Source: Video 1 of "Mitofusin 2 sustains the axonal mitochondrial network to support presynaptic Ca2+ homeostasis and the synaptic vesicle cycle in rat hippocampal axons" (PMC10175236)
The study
The authors culture embryonic rat hippocampal neurons, image fluorescently labelled mitochondria in their axons, and ask how mitochondrial traffic and fusion relate to mitochondrial quality control and to presynaptic function.

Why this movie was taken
It is part of the basic description of mitochondrial traffic in unstressed, unmodified neurons, about two weeks in culture. Neurons grow in a microfluidic device in which axons cross 450 µm long microchannels, away from cell bodies and dendrites. The soma side was stained with MitoTracker Green and the axon side with MitoTracker Red, so dye colour indicates the side where a mitochondrion was labelled. Green is MitoTracker Green; magenta is presumably MitoTracker Red. The single panel shows a stretch of microchannel, background-subtracted, live wide-field imaging. Which end faces the cell bodies is not marked. Frames are 5 s apart for 5 min; clock in min:s. Scale bar 5 µm.

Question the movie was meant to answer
How do mitochondria labelled on the soma side and on the axon side move along axons, and do the two groups compare in direction, length, speed and pausing?

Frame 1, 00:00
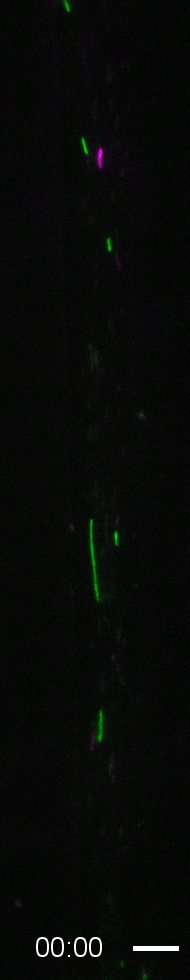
Axons running through this microchannel depend on mitochondria for ATP and calcium buffering far from the cell body, and they keep that supply moving along microtubules. In axons generally, microtubule plus ends point away from the soma, so kinesin-1, coupled through Miro and TRAK adaptors, carries mitochondria outward and dynein carries them back; many others stay docked, held partly by anchors such as syntaphilin. Here the dyes record where each organelle was when stained: MitoTracker Green marks those from the soma side, MitoTracker Red those from the axon side. The movie can therefore ask whether newly arriving and returning mitochondria travel differently, and whether the two pools meet.

At this moment the stretch holds both pools, sparsely. Several soma-labelled mitochondria are bright, ranging from about 1.5 µm rods to one roughly 9 µm long thread, whereas only one axon-labelled mitochondrion, about 2 µm long, is equally bright, with a few fainter ones. All lie along the channel, as expected for organelles confined in thin axons. Soma-labelled organelles this far into the channel have probably been exported since staining. Several axons probably share the channel, so neighbours, including the bright pair side by side, may belong to different cells. One frame cannot show direction, speed or pausing.

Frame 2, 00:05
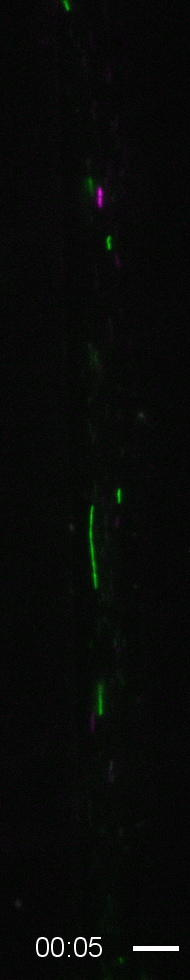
Motors are driving mitochondria both ways along the channel, while other mitochondria stay docked. The bright axon-labelled mitochondrion and the soma-labelled rod beside it each advance about 4 µm the same way, roughly 0.8 µm/s, if the dimmer, blurred profile is the same rod, probably slightly out of focus. Farther along, three soma-labelled mitochondria head the opposite way: a short rod at about 0.9 µm/s, a longer one at about 0.55, and the 9 µm thread at about 0.3. These rates fit microtubule motors, and the slower averages could include pauses or drag.

Neither pool moves in only one direction. A faint axon-labelled mitochondrion beside the longer rod shifts about 2 µm along with it, against the bright one's heading. Kinesin-1 probably drives one stream and dynein the other, but without knowing the soma end I cannot say which. A short soma-labelled rod between the streams and other faint axon-labelled mitochondria barely shift, consistent with anchoring. The bright pair draw closer sideways but keep separate dyes, so nothing indicates fusion.

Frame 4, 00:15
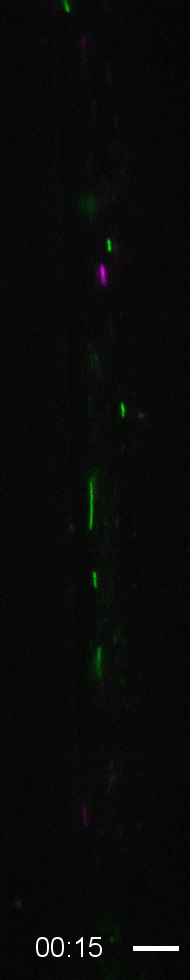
The 9 µm soma-labelled thread comes apart: by 00:10 a 1.7 µm piece remains where its trailing end lay, and by 00:15 the leading part has pulled about 4.6 µm clear. Before that, both ends of the thread had advanced together by about 1.4 µm with no dark gap along it, so the piece was travelling with the rest and then stopped. Drp1-mediated fission, with motors pulling against a newly anchored end, is therefore likely, although two mitochondria running end to end would look the same.

The bright axon-labelled mitochondrion holds about 0.8 µm/s past the docked soma-labelled rod, with no visible dye exchange, while its former blurred companion falls behind. Of the opposing soma-labelled mitochondria, the short rod keeps running at 0.8–1.1 µm/s, whereas the longer one nearly stops after 00:10, perhaps pausing.

Two fainter axon-labelled mitochondria also head the bright one's way. One is entering the field; the other, if correctly matched, had moved with the longer rod and now reverses, covering nearly 8 µm by 00:10 and about 2 µm more by 00:15. The shared direction is probably dynein-driven return toward the soma, though three organelles, one freshly reversed, are thin evidence.

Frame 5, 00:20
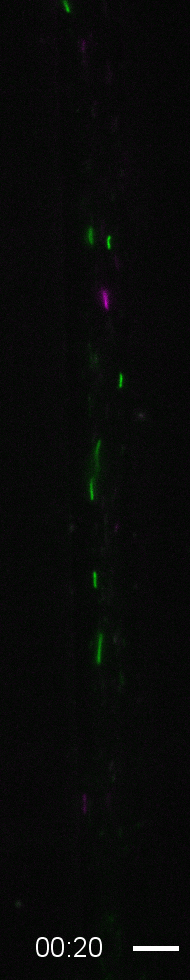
Motor-driven traffic continues both ways. The leading part of the former thread advances 3–4 µm (0.6–0.8 µm/s) and now appears as a sharp rear rod and a dimmer, sideways-shifted front section. It may be bending through the focal plane, dividing again, or separating from an overlapping organelle. The piece left behind stays put, as if anchored.

The short soma-labelled rod runs on the same way at about 0.65 µm/s, and the longer one behind the stationary piece creeps about 1.5 µm, slower than sustained motor runs.

In the opposing stream, the bright axon-labelled mitochondrion slows to about 0.5 µm/s. A blurred soma-labelled organelle, probably its former companion, sharpens as it advances about 3 µm alongside the docked rod, which only bends. The faint axon-labelled mitochondrion that entered behind them barely advances (about 0.1 µm/s), and the other, farther along, turns back again, shifting about 1.3 µm against the bright one's heading. That weakens my suggestion that the axon-labelled pool shares one direction.

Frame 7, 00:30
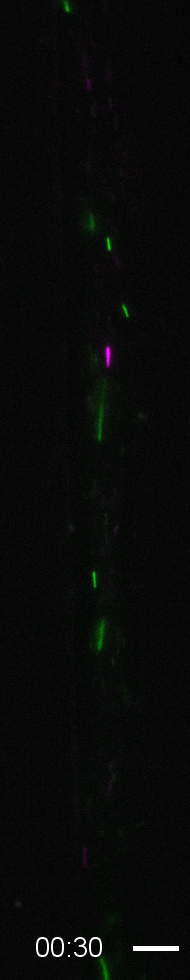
Motors carry mitochondria past each other without the two pools mixing. The bright axon-labelled mitochondrion (about 0.6 µm/s) and the short soma-labelled rod (0.7–0.8 µm/s) cross about 1 µm apart, each keeping its direction and dye, so they probably run on separate tracks or in separate axons.

The leading part of the former thread travels about 6.5 µm at 0.65 µm/s with its length unchanged, while its sharp portion switches ends. That favours one mitochondrion following a bend through the focal plane over the second division I considered. Another soma-labelled mitochondrion enters behind this stream, while the longer rod creeps on, slowing.

The blurred soma-labelled organelle reverses, backing up about 1.6 µm, perhaps through competition between kinesin and dynein. The farther faint axon-labelled mitochondrion, which had shifted the other way, now covers about 6 µm in the bright one's direction, and the one following accelerates to 0.6 µm/s. This restores some support for a shared axon-labelled direction, with dynein the likely motor.

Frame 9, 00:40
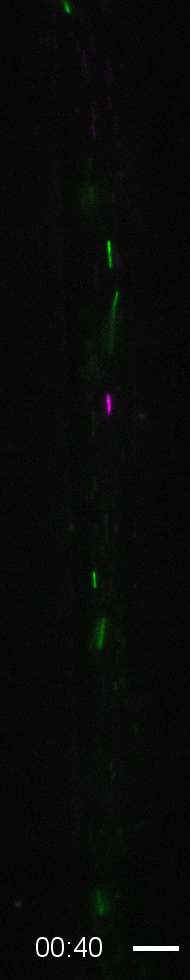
Two soma-labelled mitochondria of one colour come end to end. The short moving rod runs on at about 0.5 µm/s, and by 00:40 it and the docked rod appear as one line of about 2.8 µm, twice the docked rod's former length. Mitofusin-driven fusion could begin with such contact, but simple overlap or passing would look the same, and because both carry the same dye, mixing cannot be tested.

The 6.5 µm thread speeds up to about 0.9–1.0 µm/s and passes the bright axon-labelled mitochondrion, overlapping it at 00:35. Both emerge with their own dyes and headings, so that encounter shows no fusion. The axon-labelled one slows from 0.6 to 0.4 µm/s around the crossing, perhaps from crowding or chance pausing.

The reversed blurred soma-labelled organelle backs up another 2.7 µm, then stalls, whereas a faint axon-labelled mitochondrion pauses, then apparently jumps about 5 µm in the bright one's direction. The newcomer slows, and the longer rod has almost stopped about 3.4 µm short of the stationary piece, at least pausing.

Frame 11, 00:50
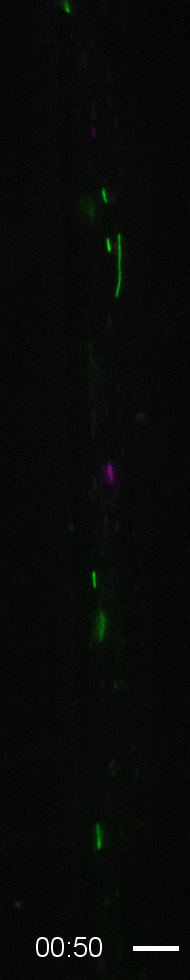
The two soma-labelled rods that met end to end separate again, so their contact did not lead to lasting fusion. By 00:45 one rod has the docked rod's old position, length and brightness, while another, dimmer one of similar length is running on in the original direction, reaching about 4 µm beyond it by 00:50. The moving rod therefore probably just passed, at about 0.9 and then 0.5 µm/s, although a brief contact in which the two swapped roles cannot be excluded.

The 6.5 µm thread now comes wholly into focus as one continuous, bending mitochondrion, arguing against a second division. It slows from about 0.75 to 0.5 µm/s alongside the docked rod. The bright axon-labelled mitochondrion, clear of its crossing, recovers to about 0.75 µm/s, so its slowing was transient.

The newcomer also resumes, at about 0.7 µm/s. The blurred soma-labelled organelle backs up another 1.6 µm, then turns and advances about 3 µm, as expected if opposing motors alternate in control. The longer rod and the stationary piece barely shift.

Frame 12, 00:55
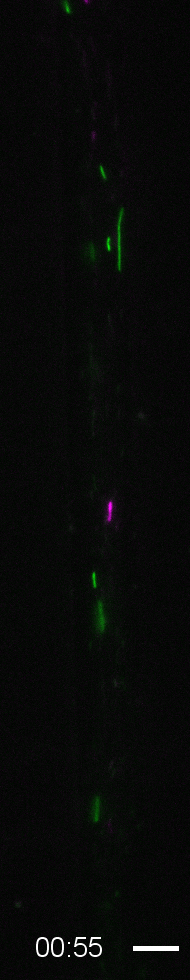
Both streams keep moving under motor drive, and an organelle that had wavered now makes a sustained run. The blurred soma-labelled mitochondrion that had turned back advances about 4.8 µm, near 1 µm/s, past the docked rod. After its stall and reversals, one motor set has the upper hand, though one run does not show that it will last. It moves with the bright axon-labelled mitochondrion, which speeds up slightly to about 0.85 µm/s. That organelle's sudden brightness probably reflects its return to focus, not a stronger membrane potential.

In the opposing stream, the short soma-labelled rod holds about 0.5 µm/s, while the 6.5 µm thread and the newcomer each run near 0.6 µm/s. The thread matching a mitochondrion much shorter than itself suggests that length alone does not set speed here.

The longer rod creeps about 1 µm closer to the motionless stationary piece, so it is not firmly docked. Another axon-labelled mitochondrion just appears at the field's edge, apparently heading the bright one's way, though its direction is not yet established.

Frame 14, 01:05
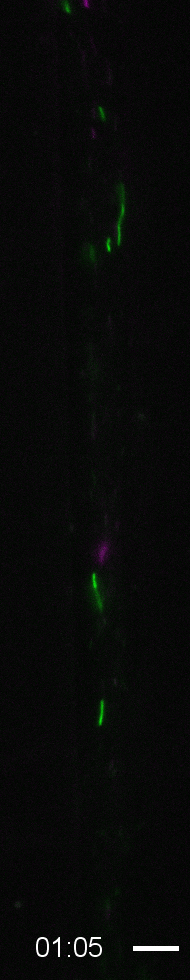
Two more soma-labelled mitochondria meet end to end. The longer rod creeps 0.6 µm, then about 1.6 µm, until by 01:05 it forms one roughly 4 µm line with the stationary piece, which barely moves. Fusion could start this way, but the last such contact separated, and shared dye again leaves overlap possible.

Motor speeds diverge within one stream. The newcomer accelerates to about 1.2, then 0.9 µm/s, and the short rod rises from about 0.55 to 0.75 µm/s, passing a faint, currently motionless axon-labelled mitochondrion without visible mixing. The 6.5 µm thread instead slows to about 0.4, then 0.1 µm/s, perhaps pausing.

In the opposing stream, the bright axon-labelled mitochondrion drops from about 0.65 to 0.25 µm/s as it defocuses and nears the longer rod and stationary piece; its dimming need not mean depolarisation. The blurred soma-labelled organelle has stalled beside the docked rod, so its run was brief. The axon-labelled one at the field's edge hardly advances, so its heading remains unproven.

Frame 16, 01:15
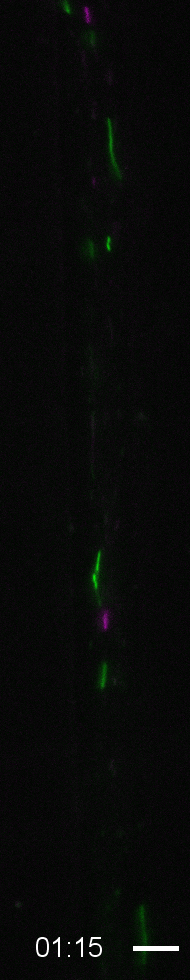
Motors restart several mitochondria that had slowed, so those pauses were temporary. The 6.5 µm thread accelerates from its near stop to about 0.5, then 0.9 µm/s, clearing the docked rod. The bright axon-labelled mitochondrion recovers to 0.55, then 0.9 µm/s while passing the soma-labelled pair, again with no visible dye mixing.

Within that pair, the longer rod now emerges about 2 µm beyond the stationary piece, so it probably slid past. A faint tail remains behind, however, so a stretched or joined organelle is still possible.

The faint axon-labelled mitochondrion that had been motionless shifts about 1 µm, then covers about 4 µm after 01:10 in the bright one's direction, so it was only paused. The one at the field's edge edges inward the same way, further supporting a shared axon-labelled heading.

Speeds in the opposing soma-labelled stream remain uneven: the short rod slows from 1.0 to 0.6 µm/s and the newcomer to about 0.4, while another long mitochondrion, about 6 µm, enters at about 1 µm/s. Length again does not predict speed.

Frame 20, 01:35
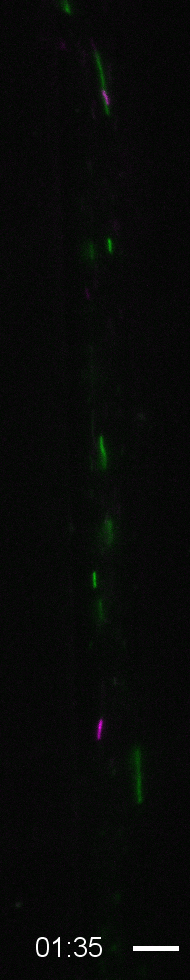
Oppositely driven mitochondria meet head-on and keep going. By 01:20 the bright axon-labelled mitochondrion and the newcomer coincide. They then separate with their own dyes and headings, so the mixed signal was overlap, not lasting content mixing. The axon-labelled one slows to about 0.3 µm/s, then runs at 0.95, while the newcomer reaches 1.0 as it passes the stationary piece.

The longer soma-labelled rod departs at up to 0.9 µm/s, so its contact ended without lasting fusion. The "tail" stays put and is probably a separate, docked mitochondrion, not a stretched connection.

The axon-labelled mitochondrion from the field's edge now clearly shares the bright one's heading, as does the faint one, which covers about 12 µm. The former meets the 6.5 µm thread and by 01:35 overlaps it, with no spread of dye. The thread nearly stalls around contact, perhaps hindered by the encounter. The other long mitochondrion, however, stops abruptly after running at about 1 µm/s, without overlapping anything visible, so pauses may arise without collisions.

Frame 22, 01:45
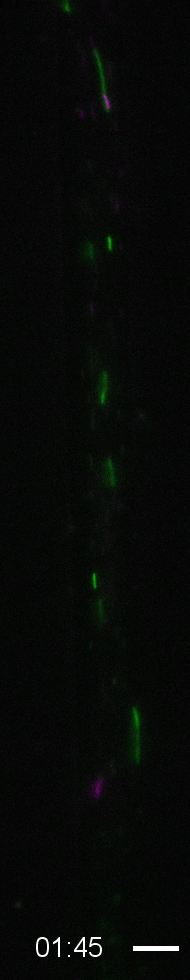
An axon-labelled mitochondrion that met the 6.5 µm soma-labelled thread now stays with it instead of passing through. It slides about 0.9 µm to the thread's trailing end by 01:40, then neither travels appreciably. A much fainter, stationary axon-labelled mitochondrion overlaps the thread's leading tip. The partners could be tethered, briefly fusing, or simply stalled in overlap; axon dye between the two ends stays near background, so there is no clear sign of content mixing. Another faint axon-labelled mitochondrion passes nearly 3 µm to the side, accelerating from 0.6 to 0.9 µm/s, so any obstruction is local, perhaps limited to one axon.

Elsewhere motors keep running. The bright axon-labelled mitochondrion rises from 0.5 to 0.75 µm/s as it passes the long soma-labelled one, which restarts at about 0.3, then 0.6 µm/s. The longer rod holds near 0.7, while the newcomer slows to 0.3, then reaches 1.0.

The blurred soma-labelled organelle advances 1.8 µm and returns to its place beside the docked rod, as if on a leash. Another faint axon-labelled mitochondrion creeps about 2 µm against the bright one's heading, so that bias is not absolute.

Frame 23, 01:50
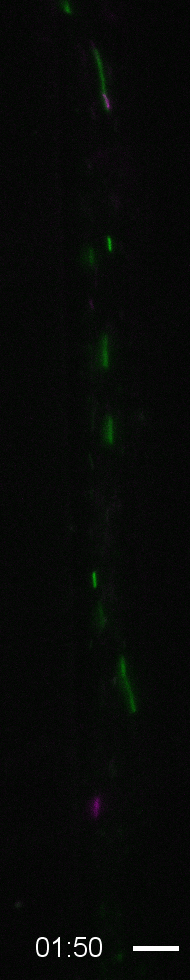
Soma-labelled mitochondria in one stream now all run at full motor speed together. The long one, about 6 µm, accelerates from 0.6 to about 1.1 µm/s and swings sideways along its length, as if following a curved track. Ahead of it, the newcomer holds near 0.9 µm/s and the longer rod rises slightly to about 0.8. The longest of the three is therefore the fastest, again suggesting that motor engagement, not length, sets speed. Its earlier abrupt stop was only a pause.

The bright axon-labelled mitochondrion instead slows from about 0.75 to 0.4 µm/s in open channel, having already passed the long mitochondrion, so no visible encounter explains it.

The axon-labelled mitochondrion remains at the trailing end of the 6.5 µm thread, and neither moves appreciably. The persistence fits tethering or a shared stall, but its dye still does not spread along the thread, giving no evidence of content mixing. The docked rod and the stationary piece hold their places, as if anchored.

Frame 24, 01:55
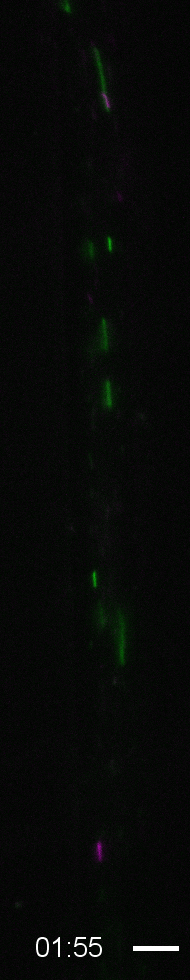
Motors now uncouple the soma-labelled stream that had been running together. The longer rod slows from about 0.8 to 0.4 µm/s while the newcomer behind it holds near 0.8, cutting their gap from about 5.5 to 3.5 µm. The rod has no visible contact ahead, so its slowing probably reflects its own motor engagement or local track, although an undyed obstacle would not show. The long mitochondrion continues near 1 µm/s, drawing level with the small docked mitochondrion beside the stationary piece but about 2 µm to its side. That lateral gap suggests a separate track or axon.

In the opposite direction, the bright axon-labelled mitochondrion recovers from 0.4 to about 1.0 µm/s, so its slowing in open channel was only transient. The blurred soma-labelled organelle backs up about 0.9 µm to its usual place beside the docked rod.

The axon-labelled mitochondrion stays at the end of the 6.5 µm thread, neither moving appreciably. The continued separation of their dyes still gives no clear evidence of content mixing.

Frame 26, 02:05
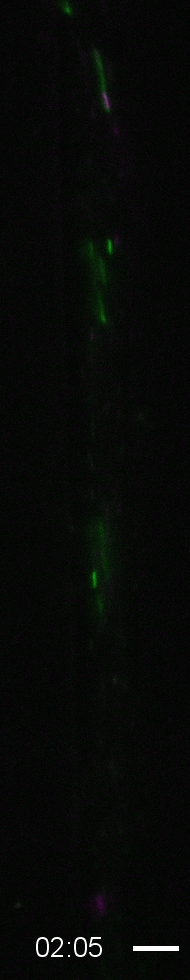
A faster soma-labelled mitochondrion catches a slower one on what may be the same track, and contact again does not join them. The newcomer covers about 6.4 µm (1.3 µm/s) while the longer rod manages about 0.4 µm/s, so by 02:00 they form one bent line of about 5.5 µm. By 02:05 two organelles, each about 3 µm, lie about 1 µm apart. Either the rod accelerated to about 0.9 µm/s and pulled away, or the newcomer overtook it; shared dye cannot distinguish these, nor rule out brief fusion followed by fission.

The long mitochondrion holds 0.9–1.0 µm/s past the stationary piece, which stays in place, as expected if anchoring outlasts passing traffic.

The bright axon-labelled mitochondrion slows to about 0.7, then 0.5 µm/s. Three fainter ones move the same way: one halts beyond the soma-labelled pair's path, one slows beside the docked rod without visible mixing, and one passes the still-stalled thread pair at roughly 1.3 µm/s, if correctly matched.

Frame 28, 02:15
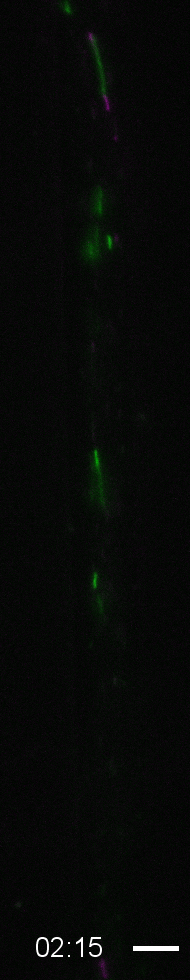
The 6.5 µm soma-labelled thread restarts and slides off the axon-labelled mitochondrion at its trailing end, advancing about 1.3 µm while its partner stays put. The trailing organelle's overlap with the thread fades, leaving them nearly end to end. This rules out lasting fusion and fits stalled overlap or loose tethering, but not exclusively: axon dye along the thread is now marginally above background, so a brief exchange remains possible. Meanwhile another axon-labelled mitochondrion enters at 02:10 and runs about 3.6 µm (0.7 µm/s) in the bright one's direction to the thread's leading end. A head-on contact has begun, but one frame cannot show whether it will hold.

In the pair that met earlier, the leading soma-labelled organelle runs at about 0.6, then 0.9 µm/s. The follower nearly pauses, then covers roughly 6 µm in 5 s, so they move as independent units. The long mitochondrion slows modestly to 0.75 µm/s.

The bright axon-labelled mitochondrion recovers from 0.5 to 0.9 µm/s and reaches the field's edge. Fainter ones stall after at most short advances, including one beside the docked rod, showing that the pool's shared heading comes with frequent pauses.

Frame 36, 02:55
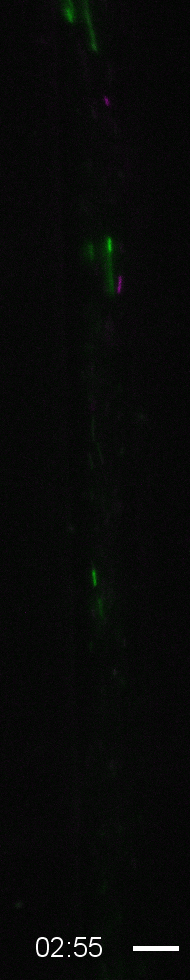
Axon-side dye now appears along the whole soma-labelled thread, so contact has probably passed material between the pools. The axon-labelled mitochondrion that met the thread head-on slides along it and emerges behind it by 02:25. From then on the thread carries a faint axon-dye signal about six times that seen on it before these contacts, higher than on other soma-labelled mitochondria here; it moves with the thread and stays. Neither bright partner visibly gains soma dye. Brief fusion then separation would fit, and in cortical axons almost every fusion is coupled to a fission [PMC6258764]. Dye leaking across a contact is also possible, and the donor could be either partner or the faint one at the thread's tip.

The partner long stalled at the trailing end departs at 0.4–0.9 µm/s, passing the docked rod about 1.3 µm to the side. The head-on one stops, backs up about 2 µm and edges forward, perhaps as opposing motors compete.

The thread creeps at about 0.2 µm/s and stalls at the field's edge, while the two independent soma-labelled organelles catch it up at up to roughly 1 µm/s on a slightly separate path. The long mitochondrion nearly halts from 02:20 to 02:35, then runs at 0.8–1.1 µm/s until it overlaps the docked rod, where shared dye cannot distinguish passing from fusion. The bright axon-labelled mitochondrion has left the field.

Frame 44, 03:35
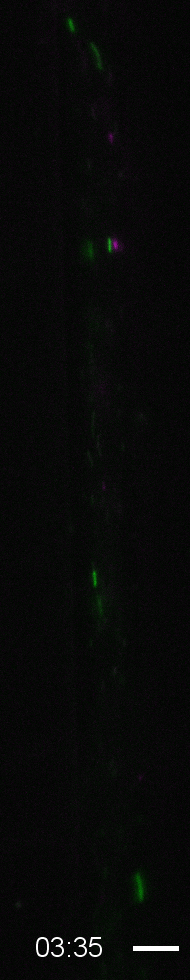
The long soma-labelled mitochondrion leaves the docked rod cleanly, so their overlap was a passage and not lasting fusion. It clears the rod at about 1.2 µm/s, dips to 0.5, recovers to nearly 1 and exits by 03:30, while the rod keeps its length and place, as if anchored.

On its way it overlaps an axon-labelled mitochondrion that had advanced about 2.6 µm and then paused, and leaves without detectable axon dye. Touching is therefore not enough for transfer. A second axon-labelled one enters behind and apparently overtakes that paused organelle, reaching the docked rod's side at about 0.9 µm/s. Because the two share a dye, they could have swapped roles instead.

A new soma-labelled mitochondrion, about 3 µm long, enters at 0.5–0.8 µm/s, supporting the pools' opposite prevailing headings. At the far edge, the thread keeps its axon dye until 03:05. By 03:10 its front has gone and a stalled organelle of about 2.8 µm remains near its trailing end, by fission or by separation of overlapping neighbours. The blurred organelle makes brief 1–1.5 µm excursions to one side and returns to the same place each time, which suits a loose tether better than free motor competition.

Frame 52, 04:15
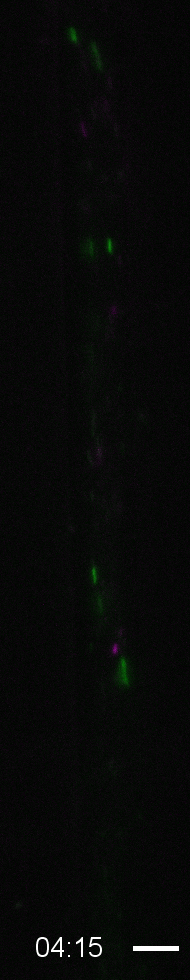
Motors now sustain an unusually long run in the axon-labelled pool. The mitochondrion beside the docked rod leaves with its own dye and covers about 42 µm in 35 s, at 0.95–1.4 µm/s, if correctly matched as its brightness varies. It passes the stationary piece nearly 3 µm to the side, probably in another axon or on another track, then drops to about 0.5 µm/s by 04:15 as it comes within about 1 µm of the incoming soma-labelled mitochondrion. Crowding could explain this, but so could a chance pause.

That soma-labelled organelle has advanced about 23 µm the opposite way at a steadier 0.4–0.7 µm/s. Opposing motor sets probably drive the two, though single organelles cannot establish a speed difference between pools.

The paused axon-labelled mitochondrion creeps, then restarts at about 1.4 µm/s and passes the docked rod at about 0.6, showing a reversible stall. Another faint one inches the same way, and a third, entering at the far edge at 04:05, covers about 8 µm in that direction. The soma-labelled organelle nearest the far edge backs up about 1 µm, while the blurred one makes a single excursion of about 1.8 µm and returns, and its 2.8 µm neighbour at the edge stays put.

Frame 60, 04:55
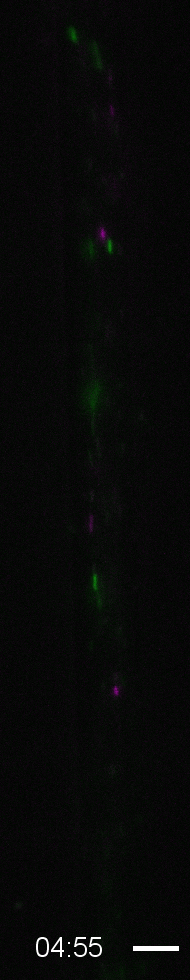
Opposing motors carry the two pools past each other once more, and their pauses look independent of these crossings. The soma-labelled mitochondrion covers about 30 µm at 0.6–0.9 µm/s, slipping beside the long-running axon-labelled one by 04:20 while both keep their dyes. That axon-labelled organelle stays stalled until 04:40, long after its neighbour has gone, so crowding is at most part of the reason I gave for its slowing. It then moves about 5 µm in 10 s and edges back slightly.

A second axon-labelled mitochondrion runs about 7 µm and stops by 04:25, before the soma-labelled one reaches it, then stays put during and after the pass. Local docking or loss of motor engagement is therefore more likely than collision.

A third axon-labelled mitochondrion enters at 04:35 and, if correctly matched, covers about 10 and then 8 µm in successive 5 s steps (2.1 and 1.7 µm/s), among the fastest runs here. It halts for 5 s in open channel, then resumes at about 1.1 µm/s to reach the docked rod's side in the pool's usual direction, probably by dynein.

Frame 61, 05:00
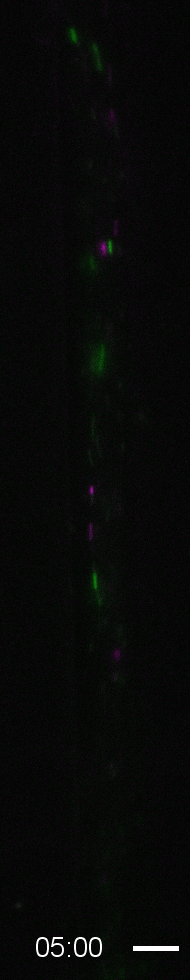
The long-running axon-labelled mitochondrion now reverses outright. After edging back earlier, it covers about 4 µm (0.8 µm/s) against its pool's usual heading, if the dimmer, defocused organelle is the same one. Even after a 42 µm run, its direction was not fixed, probably because both motor types remain attached and control can switch.

The travelling soma-labelled mitochondrion, also out of focus, keeps its heading at about 0.8 µm/s. The third axon-labelled mitochondrion slows to about 0.3 µm/s as it draws level with the docked rod, its dye still separate. Near the one that stopped by 04:25, which now shifts about 0.9 µm onward, a small axon-labelled organelle brightens. It is probably one that had been advancing out of focus from behind and now comes into focus, not a fission product, since the stopped one keeps roughly its length.

Over the five minutes, the pools show opposite prevailing headings, with reversals and pauses in both. Most encounters leave no visible mixing of dyes, but the 6.5 µm thread took up axon dye during its long contacts, and brief fusion within a pool cannot be excluded.

